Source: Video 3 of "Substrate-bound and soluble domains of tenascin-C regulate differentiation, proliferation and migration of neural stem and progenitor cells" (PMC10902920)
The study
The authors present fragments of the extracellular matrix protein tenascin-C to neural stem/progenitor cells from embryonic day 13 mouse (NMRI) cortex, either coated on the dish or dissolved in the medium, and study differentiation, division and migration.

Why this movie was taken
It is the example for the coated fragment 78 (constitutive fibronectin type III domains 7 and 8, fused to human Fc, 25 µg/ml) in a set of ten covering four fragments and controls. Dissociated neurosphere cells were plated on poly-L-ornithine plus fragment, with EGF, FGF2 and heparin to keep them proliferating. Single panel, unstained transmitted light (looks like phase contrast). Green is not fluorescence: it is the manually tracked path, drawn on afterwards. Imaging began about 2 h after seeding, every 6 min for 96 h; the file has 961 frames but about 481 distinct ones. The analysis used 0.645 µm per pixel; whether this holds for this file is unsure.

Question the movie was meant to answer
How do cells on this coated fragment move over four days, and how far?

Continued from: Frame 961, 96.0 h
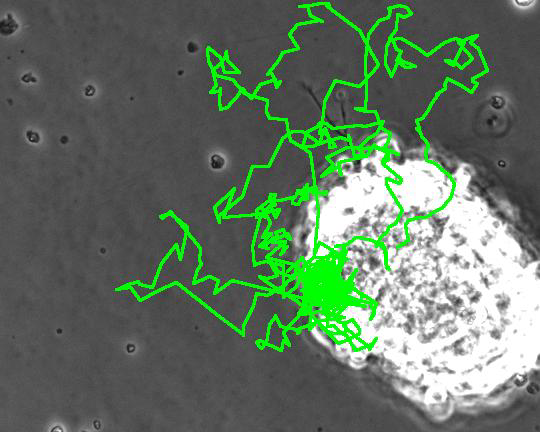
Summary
Embryonic cortical progenitors on this coating seem to hold one another more strongly than they hold the dish. On the first day, single cells probed with short processes but stayed round and nearly in place; at least four shrank by 24 h and probably died, and another was shed from a trio by 10 h. The tracked cell probably divided at 23.4–23.6 h, becoming a tumbling doublet. Survivors gathered between 24 and 32 h, and the doublet joined them at about 31.5 h. The aggregate explored locally until about 60 h, when capturing a large cluster roughly doubled it. From then on it made longer runs and frequent reversals. Lobes extending and recoiling, and strands stretched behind the rim, fit grips forming and failing under contractile tension. Runs against drifting debris at 85–88 h suggest traction of its own, although rolling or different currents higher in the medium remain possible. A second cluster that entered near 60 h left again without merging. The aggregate captured others at 91–93.4 h and 94.6–95.0 h. Enlargement therefore has two parts: sudden steps from capture, and a gradual rise of about 80% in projected area between 61–63 and 86–87.5 h. The rise most likely reflects proliferation, although flattening or capture out of view may contribute and individual divisions inside the mass are not resolved.

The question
This movie answers the question partly. Single cells move little: the tracked cell is almost stationary for a day (0–23 h), then, probably as two daughters, zigzags into the aggregate by 31.6 h. Afterwards the path follows the aggregate, with a dense tangle by 60 h and long loops by 80.6–96.0 h. Total travel is large, but the final net displacement is only about 90 pixels, near 60 µm if the scale holds and less than half the final aggregate's width. Speed and path length therefore mix single-cell, doublet and group motion. The study's example movies on poly-L-ornithine without any fragment also show round, poorly crawling cells that gather into compact groups, roaming ones in at least one control, so this behaviour is not specific to domains 7 and 8. Single fields cannot show whether the fragment changes its extent.

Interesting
1. Merged clusters become nearly circular within about two hours (91.2–93.4 h), and a second pair loses its notch within an hour but is still oval at 96.0 h, as a cohesive, liquid-like tissue would. The smoothing is clear; cadherin adhesion and cortical tension are guesses. Mixing two differently labelled populations, blocking N-cadherin and inhibiting myosin II would test them.

2. Aggregates outrun single cells and move against drift (85.8–88.0 h), so pooled, uneven grips may drive collective motion. I am moderately confident of traction, but much less so of crawling over rolling. Traction force microscopy, tracer beads at several heights and three-dimensional nuclear tracking would separate these, and plating at different densities would test the effect of group size.

3. Isolated cells collapse early while clusters persist and enlarge, so contact may protect weakly anchored progenitors. This is only suggestive, because healthier cells may simply aggregate better, one isolated cell probably divided, another survived for days, and a cell in a trio also died. Live caspase and nuclear reporters, with EdU labelling, could compare death and division in single and deliberately clustered cells.

